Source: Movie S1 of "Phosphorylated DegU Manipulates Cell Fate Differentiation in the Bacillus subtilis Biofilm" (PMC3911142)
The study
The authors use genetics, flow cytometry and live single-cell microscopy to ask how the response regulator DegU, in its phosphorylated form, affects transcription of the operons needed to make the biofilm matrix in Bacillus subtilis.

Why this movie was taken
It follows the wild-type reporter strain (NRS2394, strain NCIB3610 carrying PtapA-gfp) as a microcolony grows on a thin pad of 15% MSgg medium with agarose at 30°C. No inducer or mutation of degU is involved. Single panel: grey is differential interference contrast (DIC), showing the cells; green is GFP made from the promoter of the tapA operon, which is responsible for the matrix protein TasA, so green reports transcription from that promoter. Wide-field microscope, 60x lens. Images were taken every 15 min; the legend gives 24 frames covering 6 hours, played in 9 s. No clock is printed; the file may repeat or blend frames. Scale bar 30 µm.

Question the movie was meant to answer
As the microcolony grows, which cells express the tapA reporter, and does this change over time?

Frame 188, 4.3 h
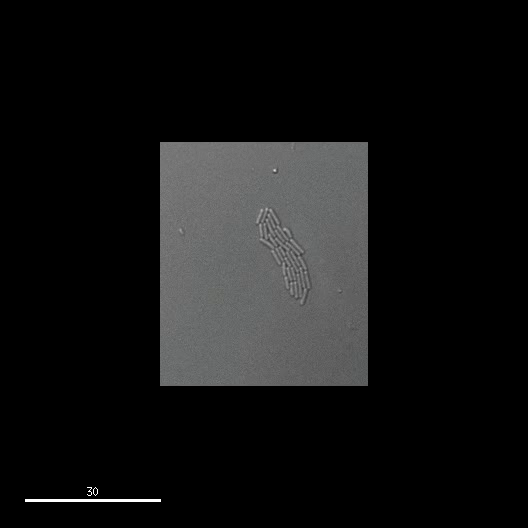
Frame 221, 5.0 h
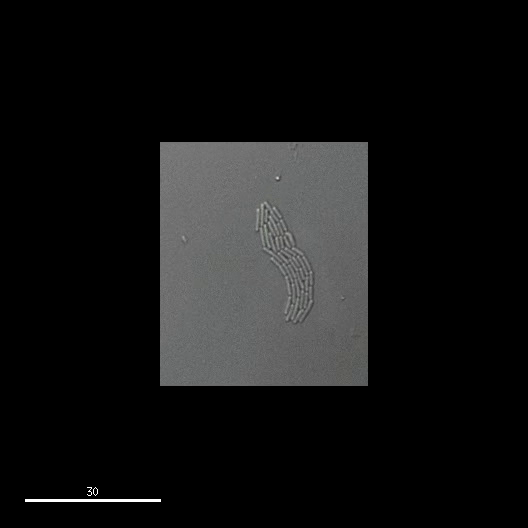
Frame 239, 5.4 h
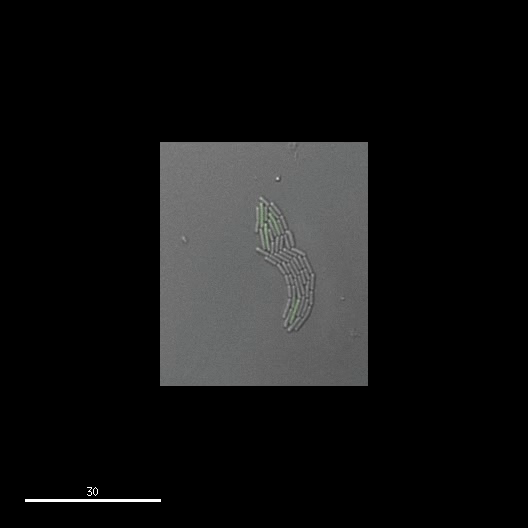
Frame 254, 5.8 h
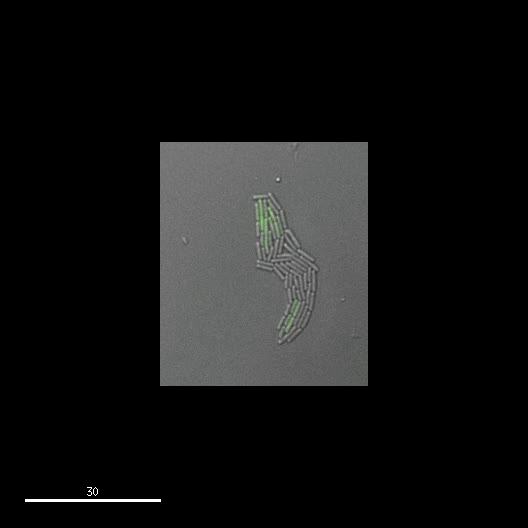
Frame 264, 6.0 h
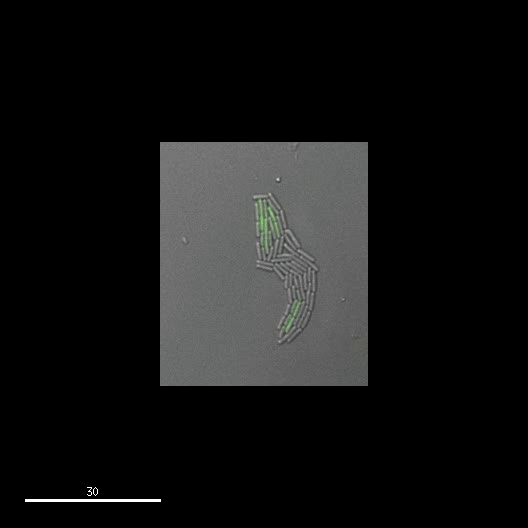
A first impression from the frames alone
Expresser groups of unequal size become visible together, suggesting a bias inherited before onset plus a shared trigger. Seen: signal becomes detectable in both groups within about one or two exposures (4.75-5.25 h), although they are about 20 µm apart with dark cells between them. The fanned group already spans several rods in neighbouring files, while the opposite group is essentially one rod that becomes two. Known: the SinI-SinR-SlrR circuit can behave as a switch, and daughters inherit regulators and GFP. Inference: if each group is a clone, the larger one shares an ancestor one or more divisions before detection, well before the smaller one needs to. Similar timing despite unequal clone size would fit a silent inherited predisposition released by a common timer or condition. Independent random switching is still possible with so few cells.

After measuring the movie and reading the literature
Two green patches light up nearly together
In one bacterial microcolony, two separate groups of cells switch on a matrix-gene reporter within about half an hour of each other, and the source paper had already traced a family tree in this same colony as its example of independent switching.

What cannot be tested comes first. Whether the groups share an inherited bias needs raw GFP and sister concordance over many lineage trees; one tree from one founder is published, and no other movie is available.

The observation holds in this one colony. Two green groups appear about 18 µm apart in a dark colony. In the compressed file the fan passes threshold at frame 220 and the opposite rod at 227, while the cells between stay near background. The opposite group is one main rod that becomes two. Timing is loose: inside the fan the left file leads, and the right file rises with the far group. The colour channel is coarse, so early GFP is hidden.

The paper already plots this. Both stills in supplementary Fig. S3B match the movie flipped top to bottom, at frames 205 and 227. At 270 min two fan rods are faintly green and the far rod is not; at 300 min both groups are on. Fig. S3A gives the genealogy: two ON events under one founder that divides at about 71 min. One is a single cell, ON at about 294 min, whose sister stays off. The other is a sister pair born at about 209 min, both ON at about 281 min. The authors count two independent, position-independent events.

Does that support an inherited bias plus a shared trigger? Only weakly. In favour, the sisters turn on together over an hour after birth. Near-coincident onset of the two events is also not common by chance: 12-14% within 15 min at a constant per-cell rate and 9-12% from the 15 wild-type events of Fig. 5D, rising to 18-26% within 30 min. Against, 3 ON cells among 8 include a sister pair by chance 43% of the time, and the smaller event's sister stays off. The fan's right file was already a different rod from the left file's mother by about frame 127, so the fan is probably not one recent clone; that tracing is rough.

I favour separate switching events passed on by division (about 60%), with a real contribution from shared history left open (about 25%). The rising Spo0A~P level is the authors' model (Fig. 7D), unmeasured here. A multi-generation, mostly cell-autonomous Spo0A delay is known for sporulation (PMC3269414). The two groups, their timing and kinship are in the source paper; only the sister question is left.

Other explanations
1) Inherited silent predisposition released by a common timer (the reader's idea; about 25% for some real contribution). For: 1 of 1 sister pair in the larger tree clade turns on together about 70 min after birth; near-coincident onset has only about a 9-14% chance within 15 min; Spo0A can carry a multi-generation, largely cell-autonomous delay before sporulation (PMC3269414). Against: 43% chance concordance; the smaller event's sister stays OFF; the fan's right file rises later than its left file and was already a different rod from the left file's mother by about frame 127 (rough tracing), so the fan is probably not one recent clone. The two causes, inherited bias and common trigger, cannot be separated here. 
2) Shared local environment or position (about 5%). For: similar time. Against: most neighbours are dark; the authors call the events position-independent. 
3) Apparent synchrony made only by display threshold or chroma coding (about 10%). For: blocky chroma, and the 270 min still shows the fan earlier. Against: the still shows both groups ON by 300 min.

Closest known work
Nearest: PMC3911142 (source, opened): same colony, the two events, genealogy and timing. It treats the events as independent. All that is left is the untested question of sister concordance before onset, plus the small detail that the fan's right file rises with the far group. 
PMC3269414 (opened, passages): Spo0A pulses grow over several cell cycles and defer sporulation, largely cell-autonomously; a similar silent timer, but the outcome is sporulation, not tapA. 
PMC6123443 (opened, passages): time-lapse of PtapA-yfp and Phag-cfp, with OFF cells turning tapA on and sometimes off again; no lineage test of bias in the passages read. 
PMC10134886 (opened, passages): model of slowed growth and Spo0A~P setting the single-cell tapA distribution, with simulated lineages; no sister-onset test in the passages read. 
PMC2393751 (epigenetic inheritance) and PMC2854391 (epigenetic switch) were requested but are not in the open collection, so they are leads only.

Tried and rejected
The first view_frames crop missed the colony. A full backward lineage from compressed DIC was attempted: the left founder shows a division near frame 62 (about 75 min) and the mother of the two left-file green rods divides around frames 160-172, both near the tree's 71 and 209 min; file crossings at frames 86-127 were too ambiguous to assign founders, so I cannot show that the left-file mother descends from the left founder, and the neighbouring outer-left rod that divides at about the same time gives daughters that look dark. The tree covers one founder and marks two ON cells in the larger clade, whereas the fan shows green in two left rods plus a right file, so the right file is probably outside this tree or was assigned differently; unresolved. My earlier idea that bunching alone makes the timing common was weakened by the 9-14% figures. A splice or codec cause for the green was rejected because the authors' stills show the same cells. One wrong paper id was opened and ignored.

